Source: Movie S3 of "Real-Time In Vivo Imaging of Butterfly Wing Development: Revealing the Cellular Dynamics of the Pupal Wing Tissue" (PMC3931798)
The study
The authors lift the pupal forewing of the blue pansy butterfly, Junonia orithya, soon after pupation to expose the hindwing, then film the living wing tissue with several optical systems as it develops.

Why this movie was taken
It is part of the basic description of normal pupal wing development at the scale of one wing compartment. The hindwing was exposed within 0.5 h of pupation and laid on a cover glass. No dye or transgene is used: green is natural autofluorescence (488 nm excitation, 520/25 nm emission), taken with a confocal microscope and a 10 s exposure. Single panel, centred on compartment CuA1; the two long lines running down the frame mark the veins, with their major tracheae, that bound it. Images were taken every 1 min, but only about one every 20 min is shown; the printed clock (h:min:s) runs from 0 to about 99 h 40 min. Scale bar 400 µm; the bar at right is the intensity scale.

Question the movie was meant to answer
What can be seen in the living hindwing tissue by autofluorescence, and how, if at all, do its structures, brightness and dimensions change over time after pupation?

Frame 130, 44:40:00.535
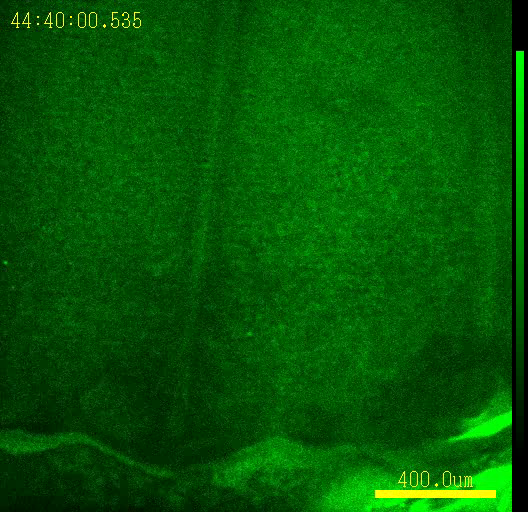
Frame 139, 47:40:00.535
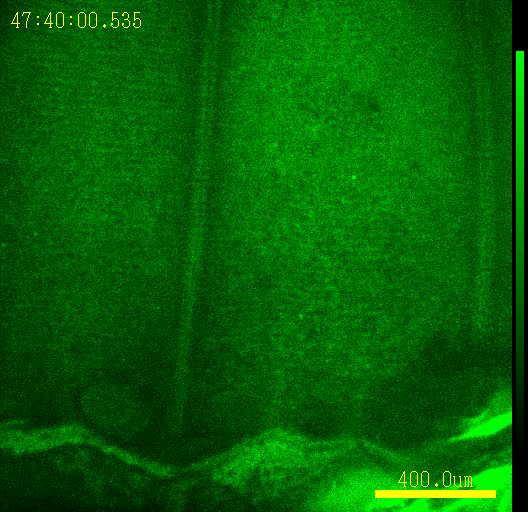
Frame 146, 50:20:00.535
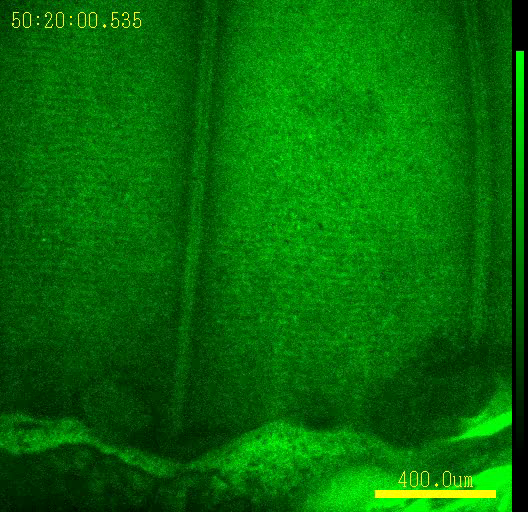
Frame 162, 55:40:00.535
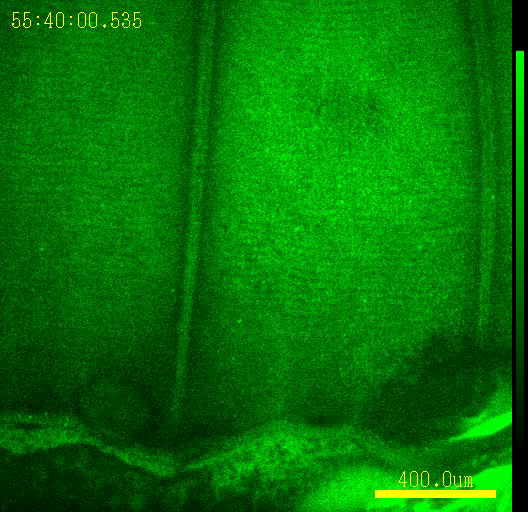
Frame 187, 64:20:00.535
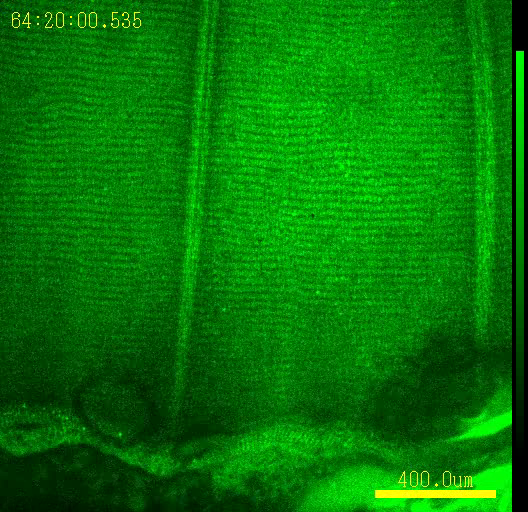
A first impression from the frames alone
Blade displacements recur about 80 minutes apart in two separate episodes. Seen: the frames the notes score as displaced are not evenly scattered. They fall at 44:40, 46:00, 47:40 and 49:00, and again at 79:40, 81:00 and 82:20, with 85:00 to 86:20 and 87:20 to 88:40 giving 80-minute steps. Between 50 and 75 h they look sparser. Known: pupal wings of another butterfly contract one to five times an hour (PMC8320941), and insect pupae show slow haemocoelic pressure pulses and discontinuous gas exchange. Inference: there may be a slow rhythm, or a modulation of a faster one, possibly shared with ventilation. The main alternative is aliasing: a contraction repeating about every 16 minutes, sampled every 20, would give an 80-minute beat. Dropped frames also disturb the sampling.

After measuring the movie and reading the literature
Pupal butterfly wing contracts roughly every 60–100 minutes
In this one pupa the wing jerks about every 60 to 100 minutes for much of the film, which are the slow contractions the authors already described and counted; sampling every 20 minutes probably did not create the pattern at two days, but could have shaped the very regular 80-minute steps after 79 hours.

Two tests would settle the question and cannot be run: the original 1-minute images over every window, and abdomen, heart or gas-exchange records of the same pupa. The published film keeps every twentieth minute.

What is seen is firm. The left vein hardly moves until 30 h and then jumps for single frames by up to 33 px, at every time the reader listed. Both veins move, unequally, so the tissue is deforming. Of 26 intervals between clear sideways jumps, 20 are 60-105 min; after 79 h it is 14 of 15.

The description needs narrowing. The events are not two episodes: between 50 and 75 h they continue mainly as loss of focus or vertical shift, with a 94-min period in the image residual but none in sideways position. Nor is 80 min fixed: the estimate is about 90 min near 48 h, 78 at 79-90 h and perhaps 65 later. Several tests are negative: 31-44 h, 66-80 h, and the residual over 80-100 h (p=0.38).

Is the spacing aliased? Around 50 h probably not. The authors plotted the same pupa from 1-minute images and found contractions at 50:28 and 52:07. Their samples between these times sit on a plateau and fit no hidden repeat except one near 19.8 min, and that would leave few resting frames, whereas 83% are at rest (assumed waveform). Another pupa, S5, with clocked 10-min images, gives 61 min. After 79 h there is no such check. A 26.7-min rhythm would also appear as 80 min, and the resting fraction there (59%) does not exclude it.

The other films vary. S4, which I first mis-timed by a factor of three, runs at about 21-35 min during 13-40 h. S2 centres on 60 min but loosely. S1 gives no significant period, and S6 was not usable. So the 60-100 min range belongs to one pupa here, with one clear supporting case.

The explanation is ordinary. The paper reports these contractions, says a single pulse takes 10-20 min, and gives a maximum of one per 35 min, falling to about nine per 10 h (Fig. 8e). The abstract's 'cycle of 10 to 20 minutes' invites the aliasing reading. A lycaenid shows one to two per hour (PMC8320941). What is left is small: contractions persisting to about 98 h in one pupa, past the stated 80 h. The driver, and any link to ventilation or heartbeat, is untested.

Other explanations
1. Aliasing of about 16 min (reader's alternative): about 3%. The abstract's 'cycle of 10 to 20 minutes' is the time a single pulse takes; the highest rate was 17 in 10 h, one per 35 min. A 16-min repeat would leave 6% flat frames, against 83% and 59% observed.

2. Aliasing of about 26.7 min, which also beats to 80 min at 20-min sampling: about 5% at 44-52 h, about 20-25% at 79-98 h. Against, first window: predicted 43% flat, observed 83%; Fig. 8b plateau points. Second window: observed 59% lies between 43% (26.7 min) and 81% (80 min), so it is not excluded, and S4 shows 21-35 min is a real rate in another pupa. The very exact 80-min run after 79 h should be read with this in mind.

3. Faster or irregular pulses partly missed: about 10%; more likely before 44 h.

4. Drift, refocus, codec: under 5%. Veins recover in one frame, move by different amounts and are still before 30 h. Frame 218 beside a clock gap may be handling and is not relied on.

5. Modulation by ventilation or heartbeat reversal: cannot tell; no such signal was recorded. The authors judge pulses too slow for the heart.

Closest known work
PMC3931798 (source, opened): nearest; same pulses, same pupa, counts per 10 h and two plotted pairs 65 and 99 min apart. What is left: spacing through the whole S3 film and continuation to about 98 h, in one pupa. PMC8320941 (opened, passages): Zizeeria maha, 5/h at 14-15 h, 3-4/h at 15-19 h, 1-2/h at 19-65 h, 2/h at 65-71 h; same phenomenon and slowing, faster, ends at 71 h. PMC6237780 (opened, passages): slow low-frequency contractions in twelve species, no intervals in the passages read. PMC4445562 (opened, passages): calcium waves in J. orithya at 5-10 min, a different and faster process.

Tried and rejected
I first timed S4 at 2 min per file frame and read a train slowing from 64 to 104 min and lasting to 120 h. Comparing frames with Fig. 3 (frames 3001 and 4353 match its 33 h and 48 h panels) shows about 40 s per file frame. The S4 intervals in checks must be divided by three: about 21 min at 13-20 h and 32-35 min at 20-40 h. That claim is withdrawn. S4 spikes remain real motion (5.6-23 px against a median 1.1). S6 was also mis-timed (Fig. 10 implies about 4 min per file frame, 24 min kept), so its call-40 rows are not used. S1 (Fig. 9: 2 min per frame, 18 min kept) gave no significant period. The first tracker saturated at 16 px and was replaced. Negative check: no repeated jumps before 30 h.

